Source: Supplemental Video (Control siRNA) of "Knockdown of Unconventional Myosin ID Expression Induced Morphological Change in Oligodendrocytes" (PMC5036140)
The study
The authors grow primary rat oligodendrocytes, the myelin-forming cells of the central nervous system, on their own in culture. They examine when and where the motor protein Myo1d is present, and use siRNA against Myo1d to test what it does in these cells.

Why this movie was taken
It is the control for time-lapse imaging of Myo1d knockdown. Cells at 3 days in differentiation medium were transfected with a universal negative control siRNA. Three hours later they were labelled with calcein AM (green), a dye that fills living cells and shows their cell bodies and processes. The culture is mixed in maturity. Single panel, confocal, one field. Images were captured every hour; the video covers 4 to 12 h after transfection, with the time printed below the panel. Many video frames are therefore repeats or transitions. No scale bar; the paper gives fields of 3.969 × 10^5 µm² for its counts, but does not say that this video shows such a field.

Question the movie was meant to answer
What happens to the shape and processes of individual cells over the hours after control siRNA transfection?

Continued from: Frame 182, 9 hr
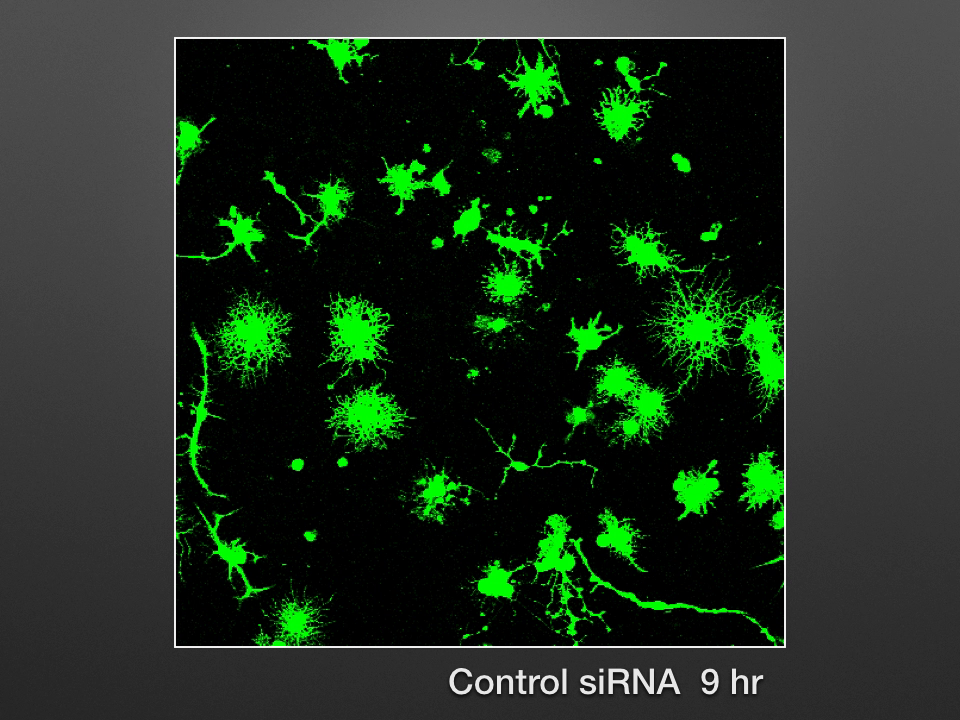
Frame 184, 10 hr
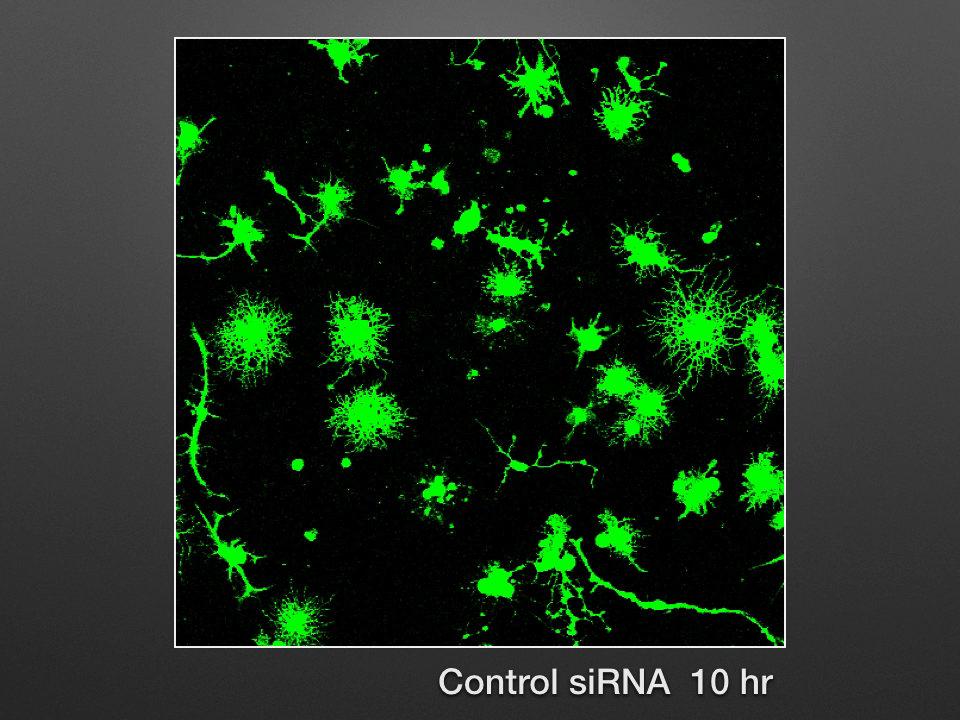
The arborised oligodendrocyte left of the precursor-like cell is now failing. The earlier suspicion of a leak is supported: its filled area drops by more than a third this hour, and its branch network has broken into scattered spots around a shrunken, lumpy core. The spots remain where the arbor was, so the branches probably beaded, fragmented or lost dye in place rather than being drawn back into the soma. That resembles the course of the lower central cell, although calcein cannot separate membrane rupture from fragmentation.

The stout multipolar cell above the right-hand group rounds its soma while its arms thin; most arm tips stay put. This suggests cytoplasm moving into the cell body, or dye leaving the thin arms first, possibly an early stress response. The lobes on the lower compact cells persist, so rapidly cycling blebs are less likely than sustained swelling or attached cells.

The precursor-like cell loses the outer part of its lower arm and its soma is plumper, so it is partly retracting. By contrast, the large radial cell on the right looks fuller than ever, with about a fifth more filled area than at 6 hr. The gain follows branches already present then, so filling or thickening explains it better than new growth. Degeneration is still cell by cell.

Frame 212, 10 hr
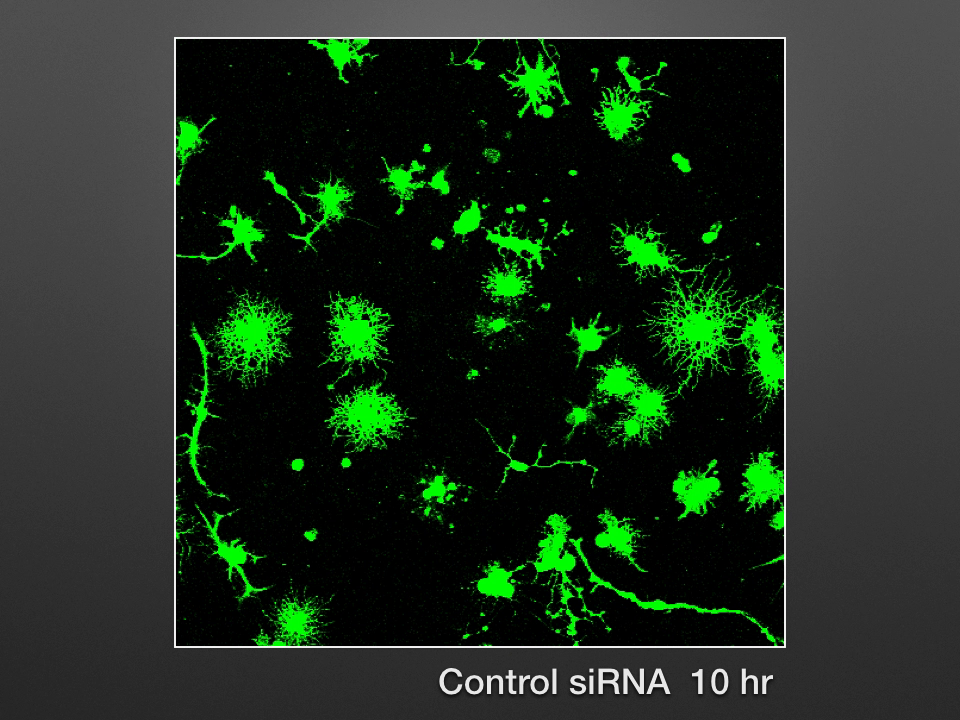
The control oligodendrocytes do not change here, because the clock still reads 10 hr and this is the same hourly capture. The failing cells have not paused, and whether the stout cell above the right-hand group goes on rounding can only be judged at the next hour.

The held view does qualify my comparison of the two failing arborised cells. The one left of the precursor-like cell has a core of several rounded, well-filled lobes, with discrete bright spots scattered where its branches were. Calcein would stay in such pieces only if membrane still enclosed them, so this cell is probably blebbing and fragmenting, as in apoptosis. The lower central cell instead keeps a small core in a faint, granular halo, which fits general dye leakage better. They may be dying differently, or be at different stages of one process; without a caspase or membrane-integrity marker, the movie cannot tell.

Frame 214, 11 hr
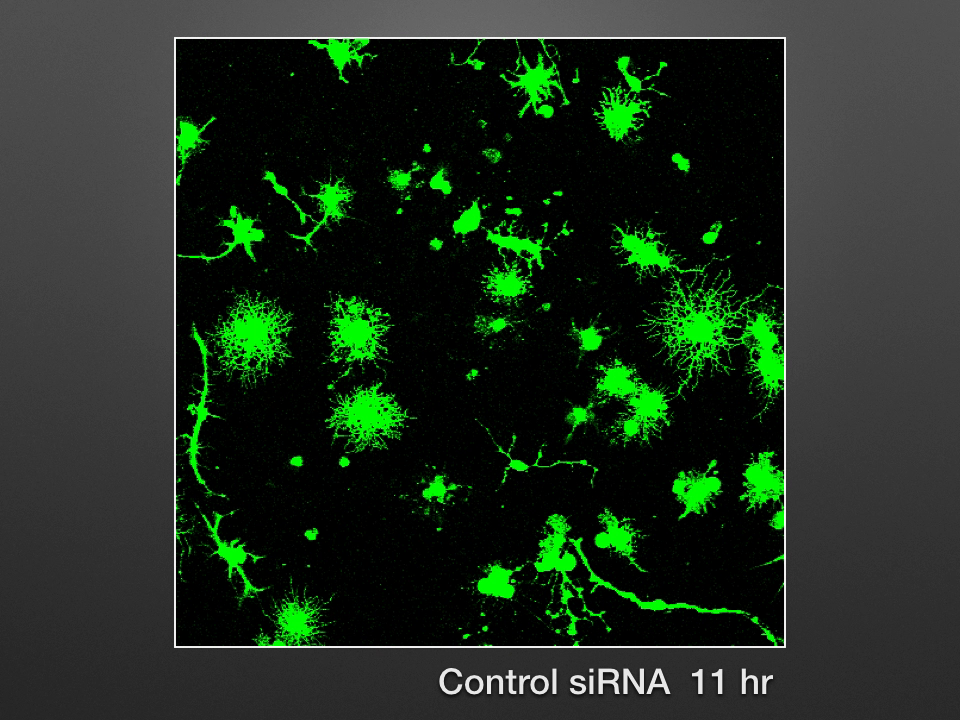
The stout multipolar cell above the right-hand group moves from rounding into probable degeneration: its arms fade to faint traces that still reach close to their old tips, while its soma stays filled. Dim, standing arms around a bright core also marked the stout-armed cell beside that group, so the arms appear to lose cytoplasm or dye before the cell body does.

A short-armed cell in the upper field fails faster. It had a filled soma and arms an hour ago and has lost nearly half its filled area, leaving a core with a mottled margin and a few isolated filled pieces where arms stood. Its arms probably fragmented as part of the cell leaked. Its close neighbour keeps its dye in a rounder, lobed body but has almost no arms left.

The fragmenting cell left of the precursor-like cell loses some peripheral spots while its core persists. To the right of the large radial cell, its neighbour's arbor is emptying: the meshwork on the side facing the large cell is becoming a faint haze beside a dense body.

The large radial cells hold their main branches, and the precursor-like cell keeps most of its arms, with a shortened lower one. Control losses thus continue cell by cell, although imaging or transfection stress may contribute.

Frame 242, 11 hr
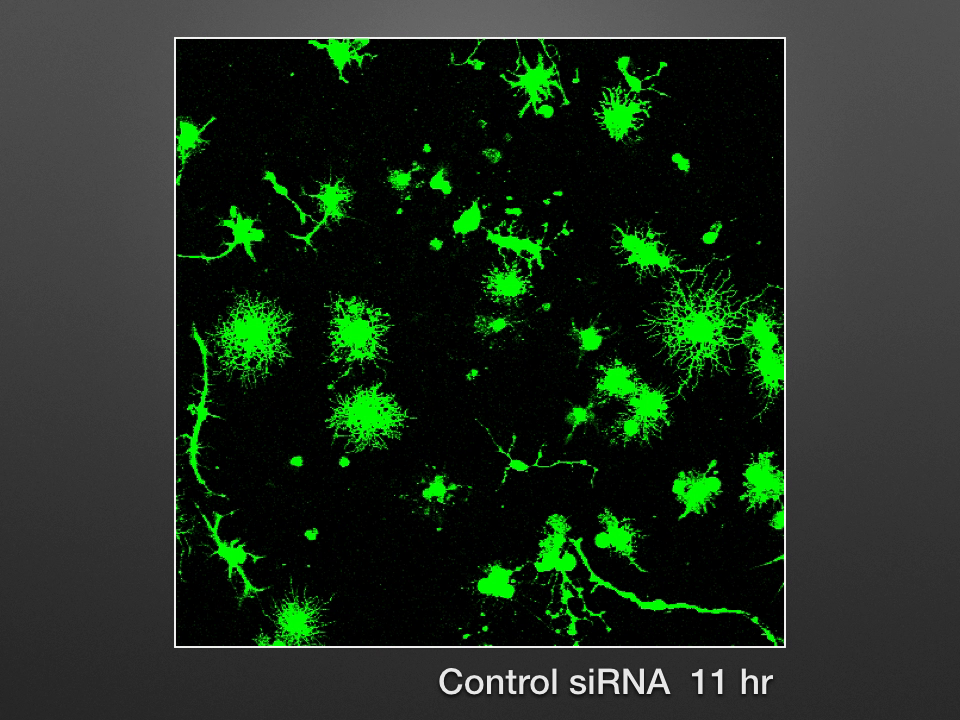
The control oligodendrocytes do not change here, because the clock still reads 11 hr and this is the same hourly capture. No biological time has passed, so neither the survival of the large radial arbors nor the decline of the stout multipolar cell can be judged further until the next hour.

The held view does refine the state of two cells. The fragmenting cell left of the precursor-like cell still has a loose ring of calcein-filled spots around its core. Some pieces have probably stayed sealed and attached while others leaked or detached, which fits fragmentation better than one sudden rupture of the whole cell. The stout multipolar cell keeps a well-filled soma and dim but recognisable arms on several sides. A freely diffusing dye should fall in soma and arms together if the membrane simply ruptured, so draining or thinning of the arms is plausible and the cell may be stressed rather than already dead; soma saturation, however, could hide a partial leak.

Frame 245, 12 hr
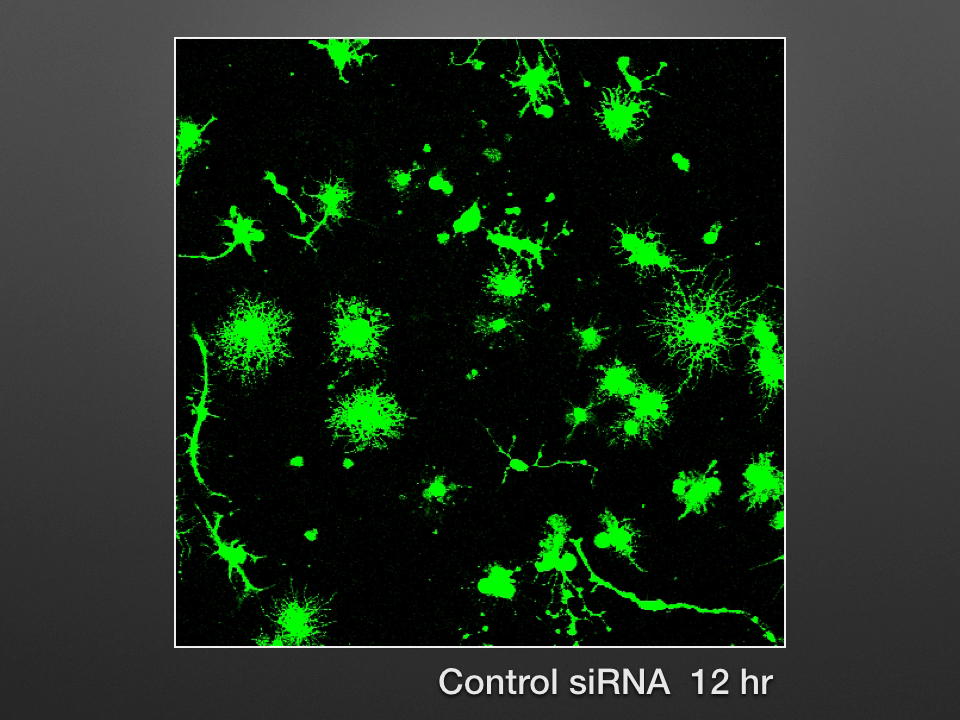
The stout multipolar cell above the right-hand group is losing dye from its cell body as well as its arms. Its filled core is smaller, its lower side is mottled, and its arms remain only as ragged traces along their old paths. Partial membrane leakage is now more likely than simple draining of the arms, and the sequence, arms first and then soma, resembles that of the stout-armed cell beside the group. The fragmenting cell left of the precursor-like cell loses more peripheral spots, and the lobed cell in the upper field resolves into two rounded, still-filled bodies.

The large radial cell on the right keeps its main branches and overall reach, but many branches look thinner than an hour ago and its filled area falls by about a tenth, perhaps from cytoskeletal strain or falling dye content. Its right-hand neighbour loses more of its arbor. The precursor-like cell keeps most arms, but its soma is more than twice its 4 hr area in outline and its lower arm is clearly shorter, which suggests cytoplasm moving back into the body.

Across these eight hours, most control cells preserved their architecture while a minority retracted, leaked or fragmented. Knockdown effects must therefore be judged against this background loss, whose cause this movie cannot identify.

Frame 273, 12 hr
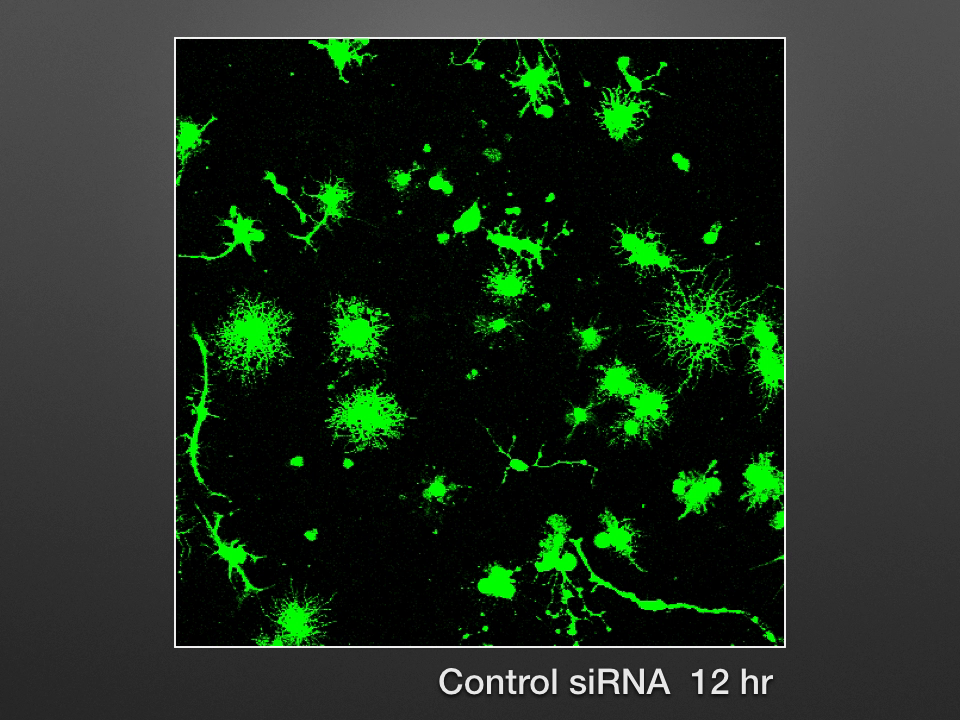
The control oligodendrocytes do not change here, because the clock still reads 12 hr and this is the same hourly capture. As the series ends at this time point, the fate of the large radial cell's thinned branches stays open. The precursor-like cell has carried swellings on its arms for several hours while keeping a well-filled soma, so beading alone does not mark a cell about to die.

The held view also limits the reading of the stout multipolar cell above the right-hand group. It keeps a well-filled core, with mottling mainly on its lower side and faint arms still standing around it, so partial dye leakage, or shrinkage of the cell body that leaves thin cytoplasm behind, fits better than complete membrane rupture. Like the stout-armed cell beside the group, it is probably degenerating, but calcein alone cannot show whether either is dead. The control's cell loss is therefore better counted as retracted or dye-depleted cells than as confirmed deaths.

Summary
Oligodendrocytes build branched arbors that, in other work, rely on microtubules in main branches and actin at tips. These control cells presumably retained Myo1d, and calcein reported which kept dye-filled cytoplasm.

At 4 hr the culture ranged from process-free and slender, precursor-like cells to dense radial arbors. Calcein-filled area rose 13% to 6 hr, mostly as existing twigs filled, then fell to 94% of its starting value by 12 hr. By 6 hr two small cells, one with short processes, had faded. By 8 hr the lower central cell and the stout-armed cell beside the right-hand group had lost much of their dye, with the outlines of their arms still standing, and several compact cells bore rounded lobes that lasted to 12 hr. By 9–10 hr a tiny central cell had lost its thread and the cell left of the precursor-like cell had broken into lobes and spots. By 11–12 hr an upper short-armed cell and the stout multipolar cell had partly emptied, and the neighbour to the right of the large radial cell was losing its arbor. Most large radial cells kept their main branches and reach. The one on the right filled further until 10 hr without clear new branches.

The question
The movie answers this well for outline, only partly for mechanism. Over eight hours most control cells kept their main processes, while at least seven process-bearing cells lost processes or dye. Comparing 4 with 12 hr shows the persistence. The losses show at 5 hr (small two-process cell), 8 hr (lower central and stout-armed cells), 9–10 hr (tiny cell, cell left of the precursor-like cell) and 11–12 hr (upper short-armed and stout multipolar cells).

In the companion Myo1d siRNA movie, filled area falls to about half by 12 hr and the area in thin processes to about a quarter, against about nine tenths here, so process loss is much milder in this control. That is one field each, with different cells.

The movie cannot say why control cells declined, because untransfected and unimaged controls are absent, or which are dead. Hourly sampling, saturated somata and poor sheet detection hide fine dynamics. One field cannot set a reliable loss rate.

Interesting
1. The precursor-like cell developed swellings on its arms by 8 hr and kept them to 12 hr, while its lower arm shortened and its soma more than doubled in filled outline. It may be slowly retracting under stress, with cytoplasm returning to the body. The shape change is fairly certain, its cause uncertain. Test with faster imaging of labelled microtubules and membrane, varying osmolarity and light dose.

2. Declining cells took different routes. The lower central and stout cells dimmed along standing arms, the stout ones keeping a filled core, whereas the cell left of the precursor-like cell fragmented. These may be distinct death programmes or stages of one. The sequences are moderately certain, the mechanisms not. Test with caspase and membrane-integrity reporters, plus caspase inhibitors.

3. Rounded, dye-filled lobes stood out on several compact cells in the lower field from 7–8 hr and persisted to 12 hr. They may be sustained blebs from cortical weakening, or attached neighbours. The lobes are clear, their identity uncertain. Test with membrane, actin and nuclear labels in z-stacks, comparing transfected with untreated cells.

